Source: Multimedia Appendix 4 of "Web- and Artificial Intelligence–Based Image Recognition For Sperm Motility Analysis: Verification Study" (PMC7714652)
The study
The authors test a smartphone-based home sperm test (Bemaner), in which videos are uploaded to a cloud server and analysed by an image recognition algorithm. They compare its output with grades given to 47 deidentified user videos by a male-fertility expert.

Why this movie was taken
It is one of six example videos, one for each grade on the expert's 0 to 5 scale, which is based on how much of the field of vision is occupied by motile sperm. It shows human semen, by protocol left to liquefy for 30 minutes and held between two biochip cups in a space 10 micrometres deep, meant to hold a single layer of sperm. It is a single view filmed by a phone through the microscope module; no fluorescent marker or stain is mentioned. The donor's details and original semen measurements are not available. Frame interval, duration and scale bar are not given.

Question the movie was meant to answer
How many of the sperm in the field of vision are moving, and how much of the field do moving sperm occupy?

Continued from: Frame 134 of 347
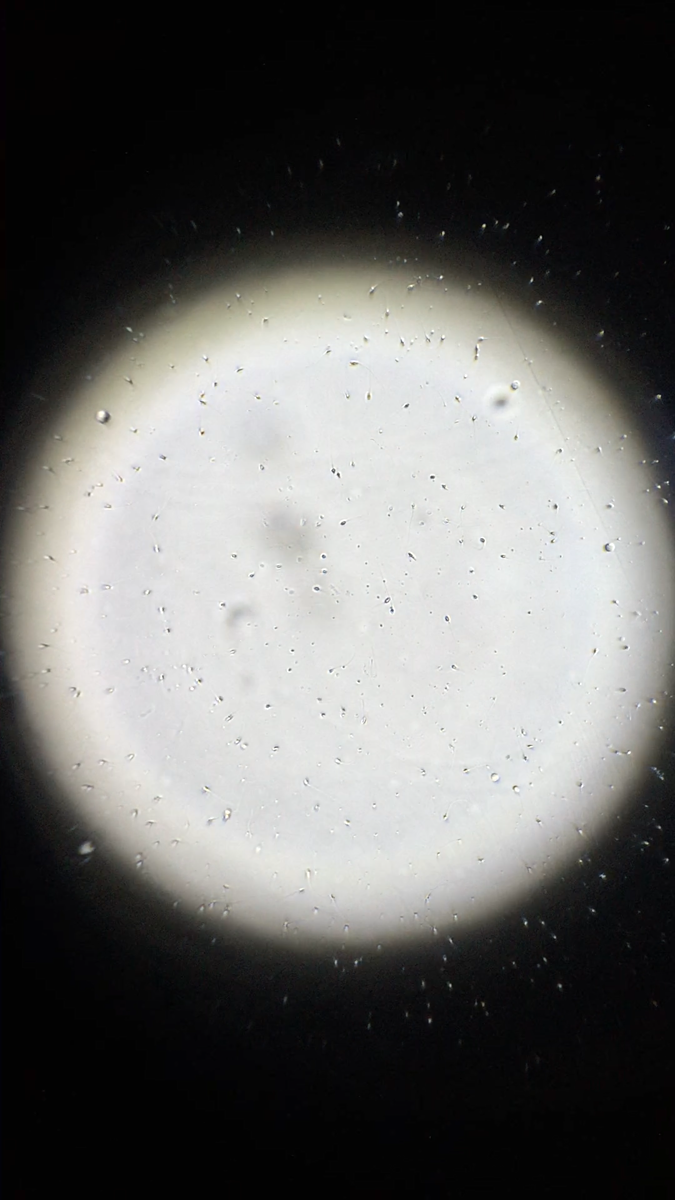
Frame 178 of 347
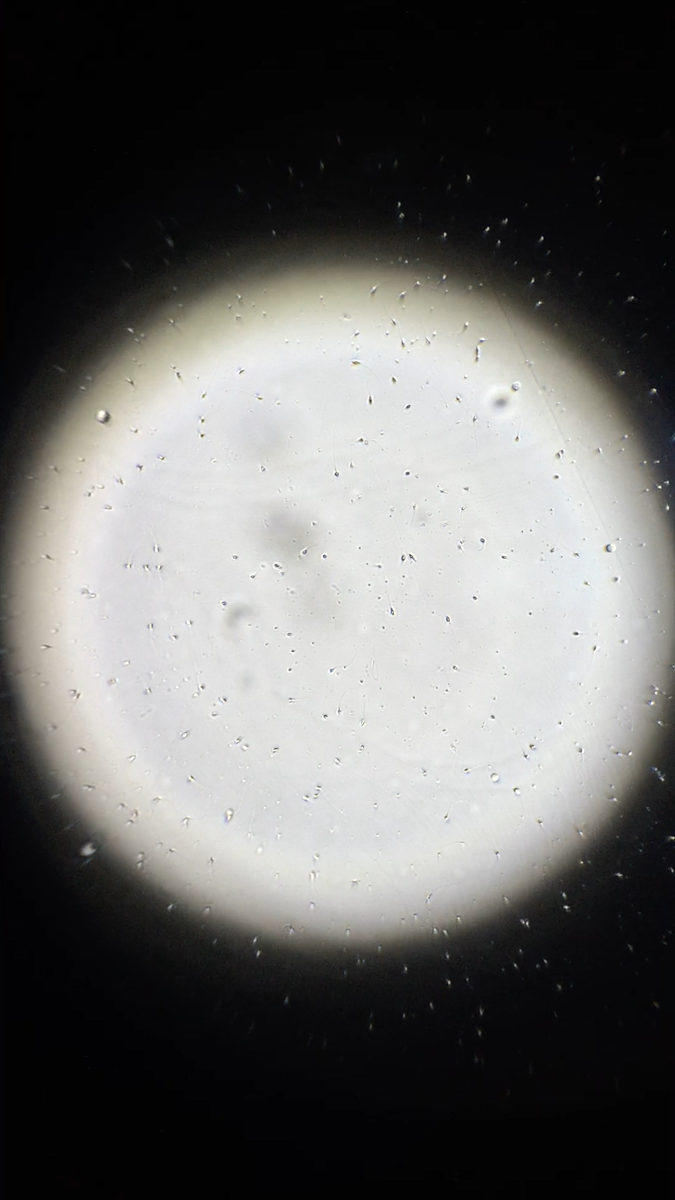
The swimmers keep going long enough to part from the cells they met, so their flagella must be renewing thrust, with ATP supply matching what dynein spends. Near the centre, the sperm that ran along its neighbour's side has left. A head now several head lengths further up and slightly right, beside another cell, is the same one, reached by a smooth path. The neighbour still lies in place with its tail straight, which strengthens the view that it is quiescent and that the contact was not adhesive. Below the centre, another sperm also keeps its head fixed and its long tail nearly straight.

Around the two round bodies toward the lower right, nearby heads rearrange while the bodies barely shift, and sperm in the dark margin also change places, again arguing against flow. The upper row is intact. The sperm that stood at its right end when the interval began has swum on up and to the right, so it was a visitor and never part of the fixed row. The motile share shows no clear change.

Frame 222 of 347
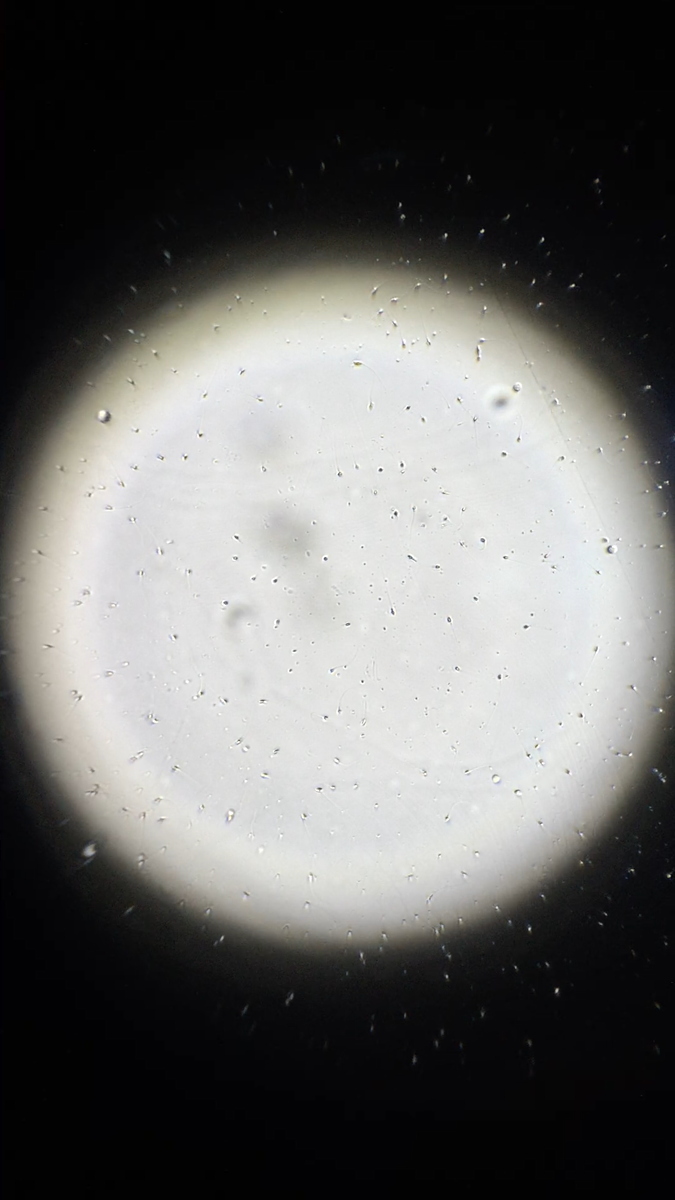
The motile sperm keep up steady thrust, with working axonemes covering several head lengths at an even pace. Toward the lower right, above the two round bodies, two sperm advance upward by nearly equal steps throughout the interval, one near the rim and one closer to the centre. Their shared heading might suggest flow, but the round bodies and several heads between them hold still, so flagellar propulsion remains the better reading. The one near the rim gains nearly five head lengths, about two thirds to three quarters of the pace of the sperm timed earlier, and the inner one is somewhat faster, which supports modest differences in speed among the swimmers.

Near the centre, the earlier up-and-right swimmer has left the second cell it lay beside, again consistent with a passing contact. That second cell and the probable quiescent neighbour below stay put, as does the long-tailed sperm below the centre. The upper row also remains. Loosely grouped heads to the left have rearranged, but the motile share shows no clear change.

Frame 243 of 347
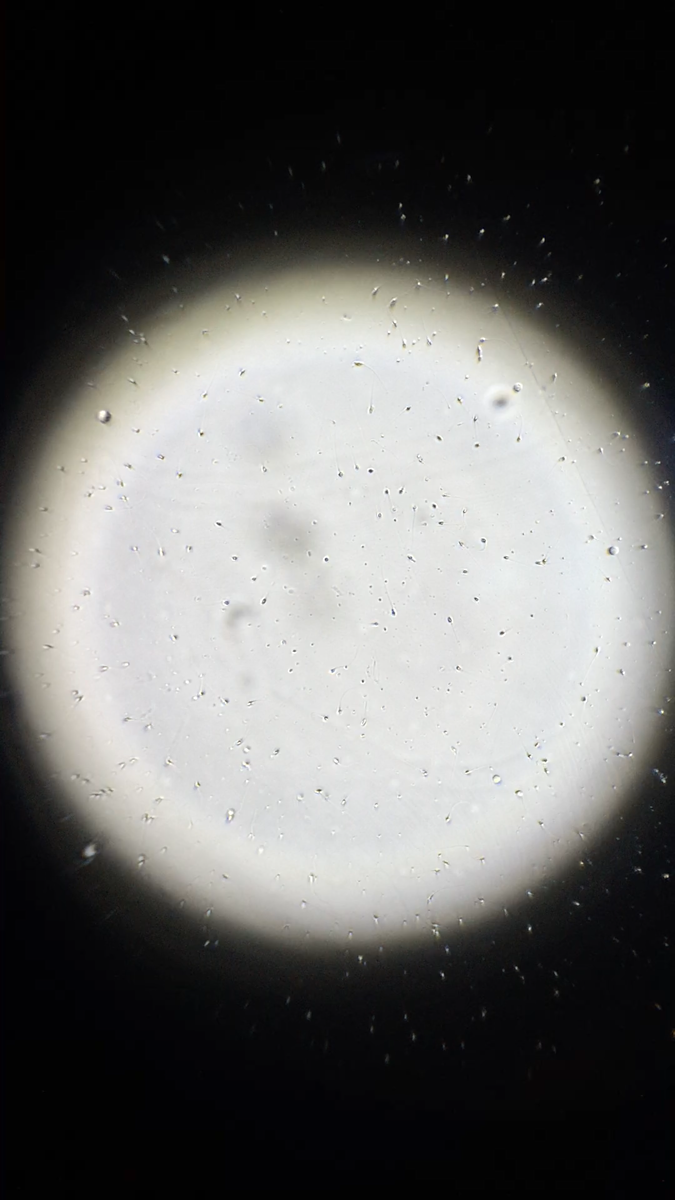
The swimmers keep independent courses even within one small neighbourhood, as expected when each flagellum's thrust sets its own heading. Around the round bodies at the upper right, one sperm below them moves left by several head lengths, another further left heads down and to the right, and a third climbs along the margin on their outer side. The bodies, and a long-tailed cell just below them, stay in place, so no common current could produce these paths. Their fairly regular steps suggest continuous beating and no prolonged stalls.

Toward the lower right, the upward swimmer near the rim continues slowly, gaining about two head lengths. Its companion closer to the centre also keeps going, up and now slightly to the right, a little faster and with a head that swings from side to side as its flagellum beats. The probable quiescent sperm near the centre, the long-tailed cell below it and the upper row remain fixed. Persistent immobility makes a brief pause still less likely, but cannot separate death from axonemal failure or adhesion. The motile share shows no clear change.

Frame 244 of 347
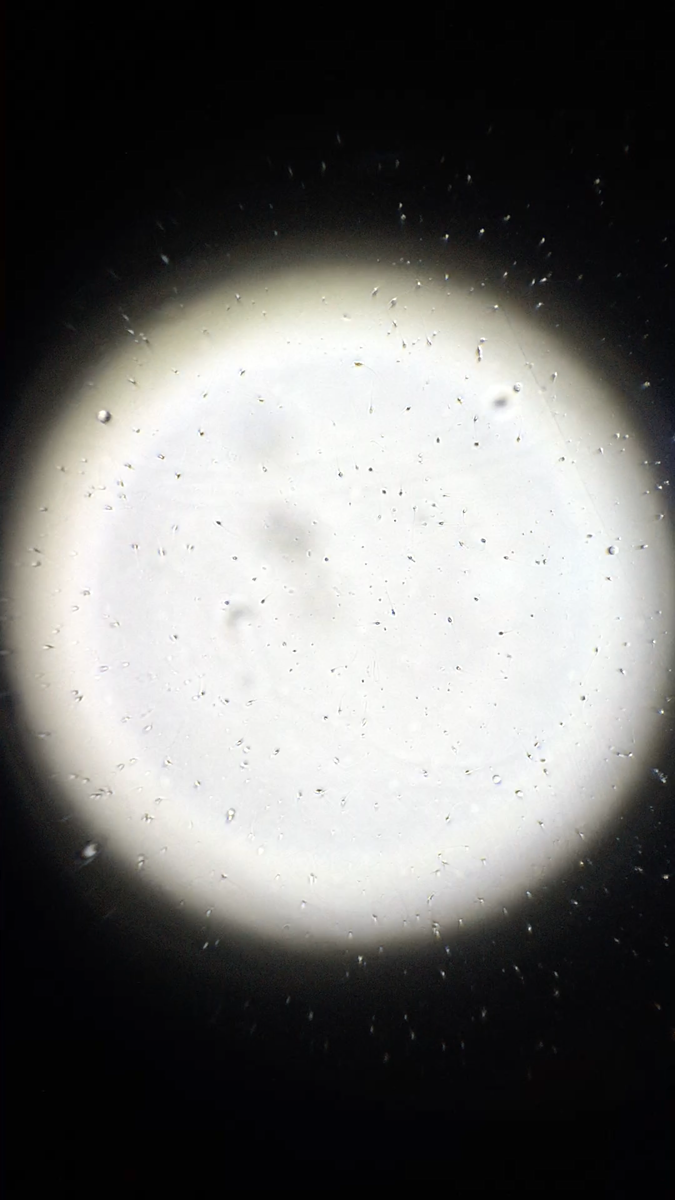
Over this single step the swimmers make only small gains, as expected of continuous flagellar propulsion sampled over a very short interval. Left of centre, two sperm shift slightly upward while their two neighbours below and between them hold position. One of the pair now shows a faint tail trailing below its head, which fits thrust from behind. Above the centre, another sperm slips left as the cell beside it moves slightly downward, and just left of centre a sperm inches right. Such mixed directions over short distances again point to separately beating axonemes, not flow.

The probable quiescent sperm near the centre keeps both its head and straight tail unchanged, and the long-tailed cell below stays fixed. The whole view brightens, so fainter tails or heads here need not mean altered beating or lost cells. The motile share shows no change.

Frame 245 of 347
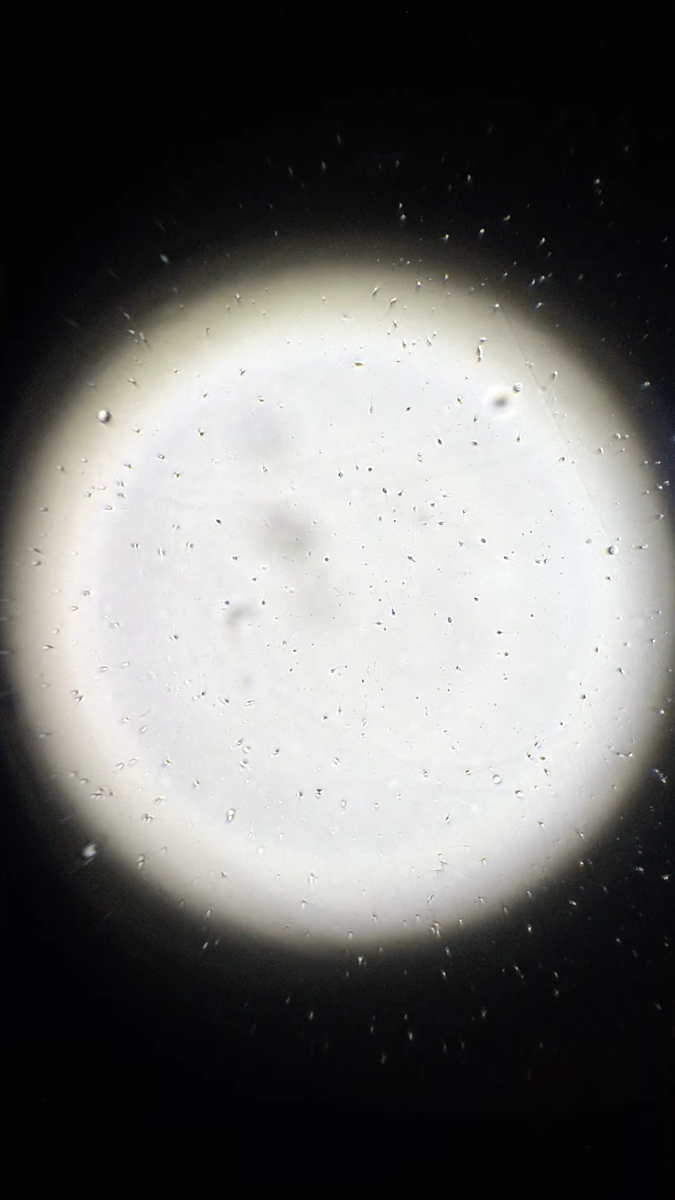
The swimmers keep thrusting and gain only a fraction of a head length in this single step. Left of centre, the two sperm seen edging upward continue up, and a faint tail now trails below each of them, while the two cells beside and between them hold still. Tails behind the direction of travel support flagellar propulsion and argue against flow.

Below the centre, two neighbouring stationary sperm give the opposite picture. One holds its tail in a smooth hook toward the upper right, the other holds a straight tail, and neither shape changes; only the brightening of the previous frame hid the far part of the hook. A live beat would carry bends along the tail within a few frames, so these axonemes are probably not working, though their different shapes need not mean different causes. The hook may be a structural bend or the posture in which the tail stopped.

The probable quiescent sperm near the centre remains unchanged, as does the motile share.

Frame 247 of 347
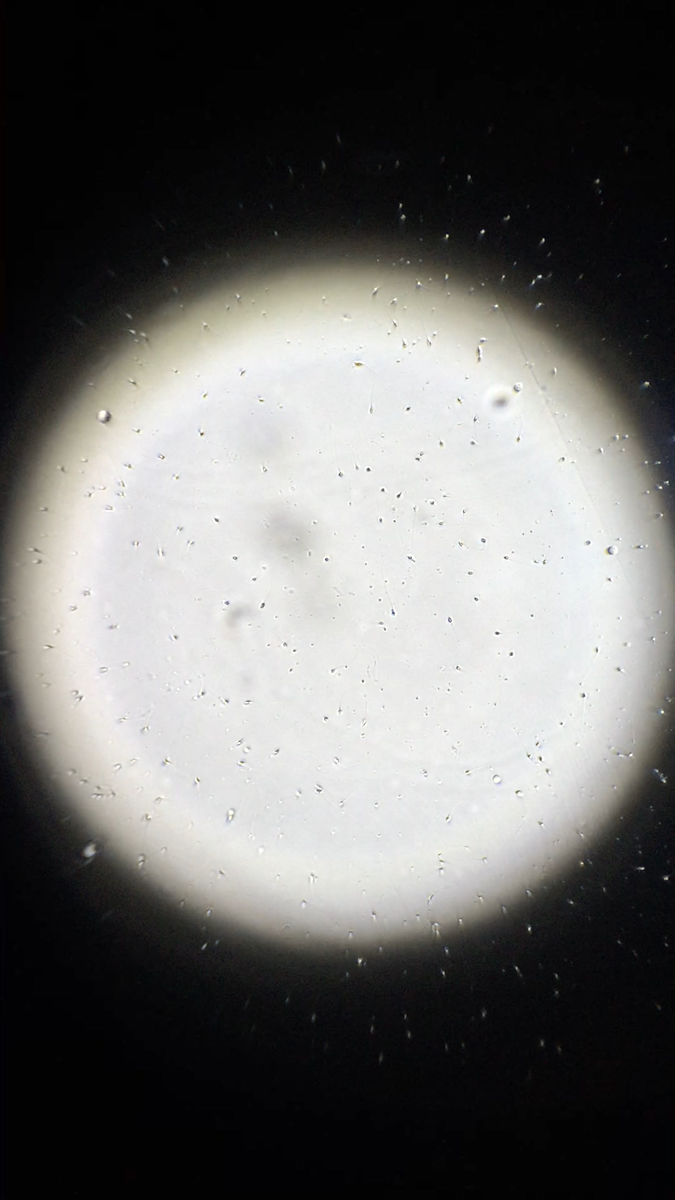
The sperm swing their heads from side to side as their flagella push them, shown best by two close neighbours right of and slightly below the centre. The lower one swings right by nearly a head length in two steps, across a course that has been mainly upward; each flagellar bend turns the head, so a step this short mostly records the swing and not the speed of advance. The upper one moves left more smoothly by about a third of a head length, with its tail trailing on the right at the start. Opposite displacements so close together cannot come from a shared current. The difference in swing probably reflects a wider beat in the lower cell.

Left of the centre, another sperm edges down with small gains. Below the centre, the stationary sperm with the hooked tail keeps that shape. The probable quiescent sperm near the centre stays unchanged, as does the motile share.

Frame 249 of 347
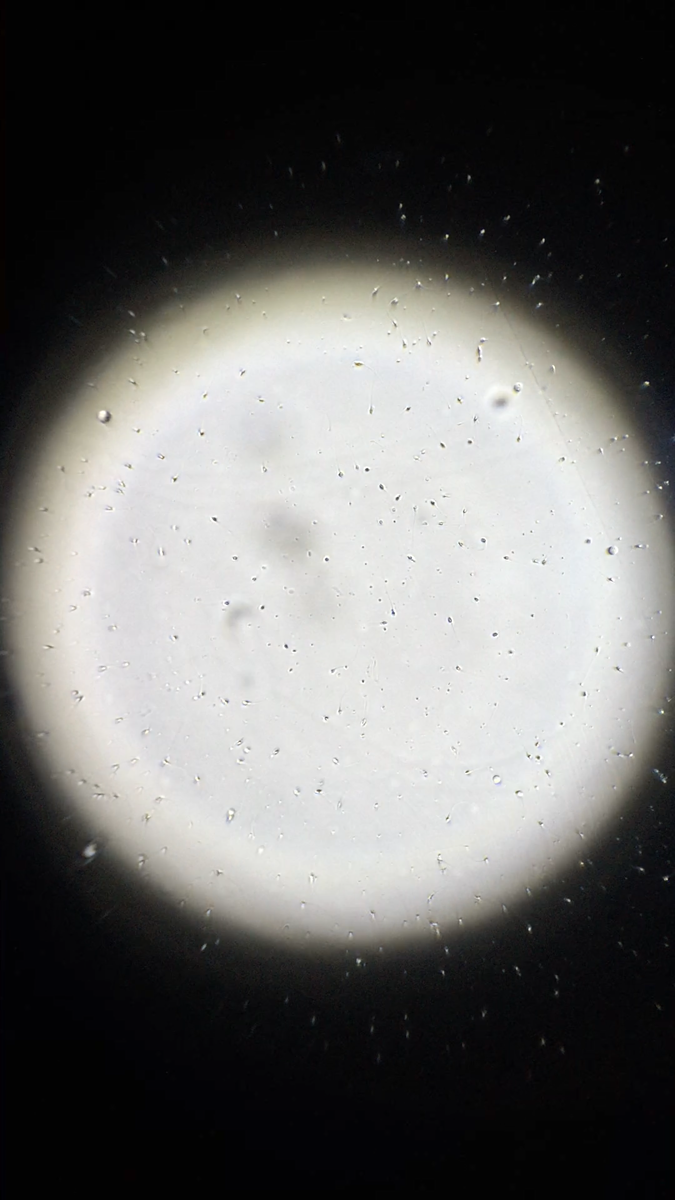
The sperm keep thrusting on independent courses, and two close neighbours above the centre show this best: one edges up while the other moves down and to the left, each by a fraction of a head length in two similar steps. Their widening separation cannot come from a shared current, so each axoneme is setting its own direction.

Left of the centre, the sperm already edging down continues slowly. Its tail first reaches far up and to the right behind the head, then is lost from view, as a beating flagellum might be when it sweeps out of focus. Nearby, above it, another head shifts slightly left while a tail appears on its lower right, the trailing side. Opposite changes in tail visibility in the same frame argue against a general focus shift as the sole cause, and probably reflect flagellar bending.

The probable quiescent sperm near the centre keeps its head and straight tail in place, and the motile share shows no change.

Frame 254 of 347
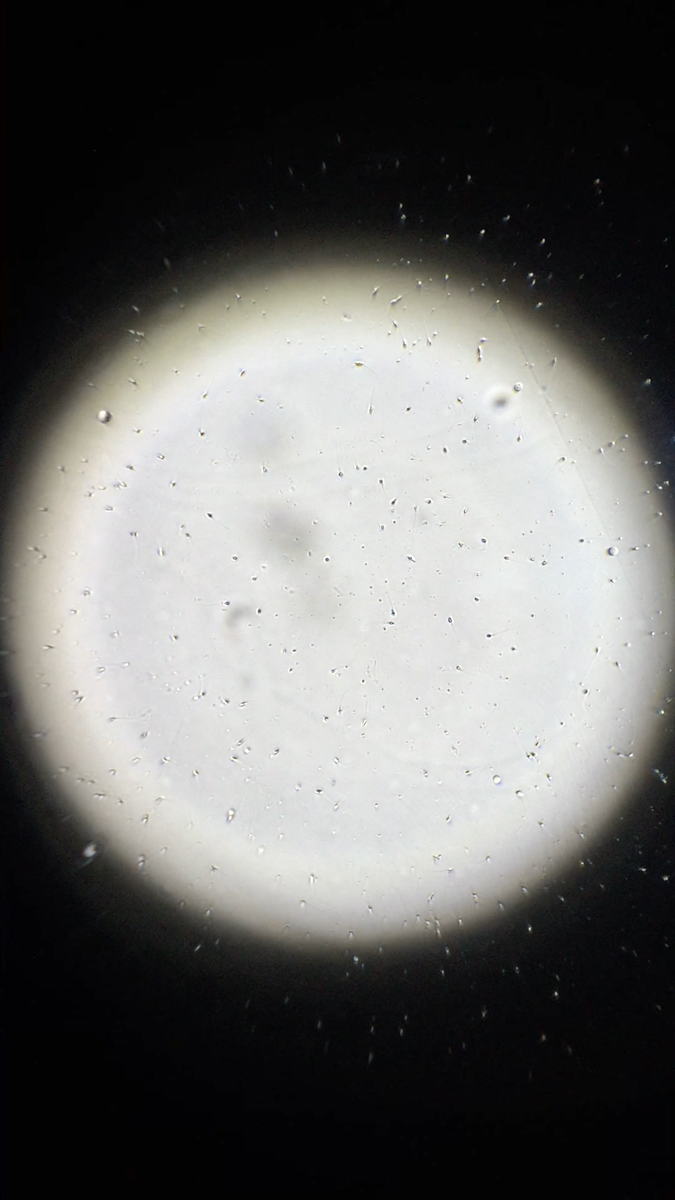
The swimmers keep turning flagellar beats into small, steady gains. The two neighbours right of and slightly below the centre continue on separate courses. The upper one moves left at each step by about a head length in all, its long tail coming into view behind it on the right. The lower one swings back and forth and makes only a small net shift right and up, because its side-to-side head movement is large compared with its advance. Averaged over several beats, the two differ little in speed.

Above the centre, the sperm heading down and slightly left continues with its tail now trailing above. Left of the centre, another moves up and left ahead of its tail. Near the right margin, a sperm draws leftward away from a round body that stays fixed. Such head-first progress in different directions again points to working axonemes.

The probable quiescent sperm near the centre remains in place, and the motile share shows no change.

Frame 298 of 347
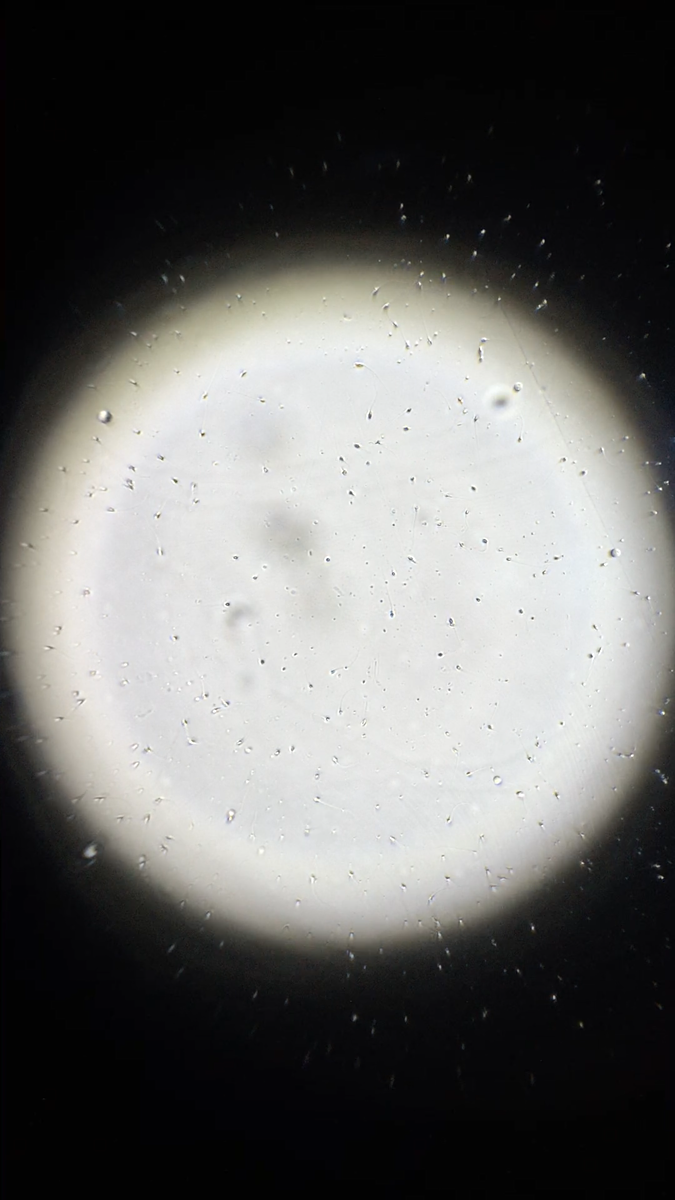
The swimmers sustain thrust long enough for two neighbours above and right of the centre to pass each other and part. One moves steadily down and slightly right, and the other heads left and slightly up, each by several head lengths in fairly even steps. Their near encounter leaves them unattached, again giving no sign of agglutination. Above the centre, a third sperm bends round in a smooth arc from downward to leftward and then upward, as a lasting asymmetry in the beat would produce.

Near the right margin, another sperm reaches a round body from its outer side, slides under its rim and comes out on the inner side, so the obstacle deflects it without holding it. The body moves by about a quarter of its width while small bodies beside it move less, so the swimmer probably pushed it as it passed.

The long-tailed cell at upper centre, the vertical row beside the upper-right round bodies and the probable quiescent sperm near the centre still hold position. The motile share shows no clear change, so the sample remains a mixture of progressing and non-progressing sperm.

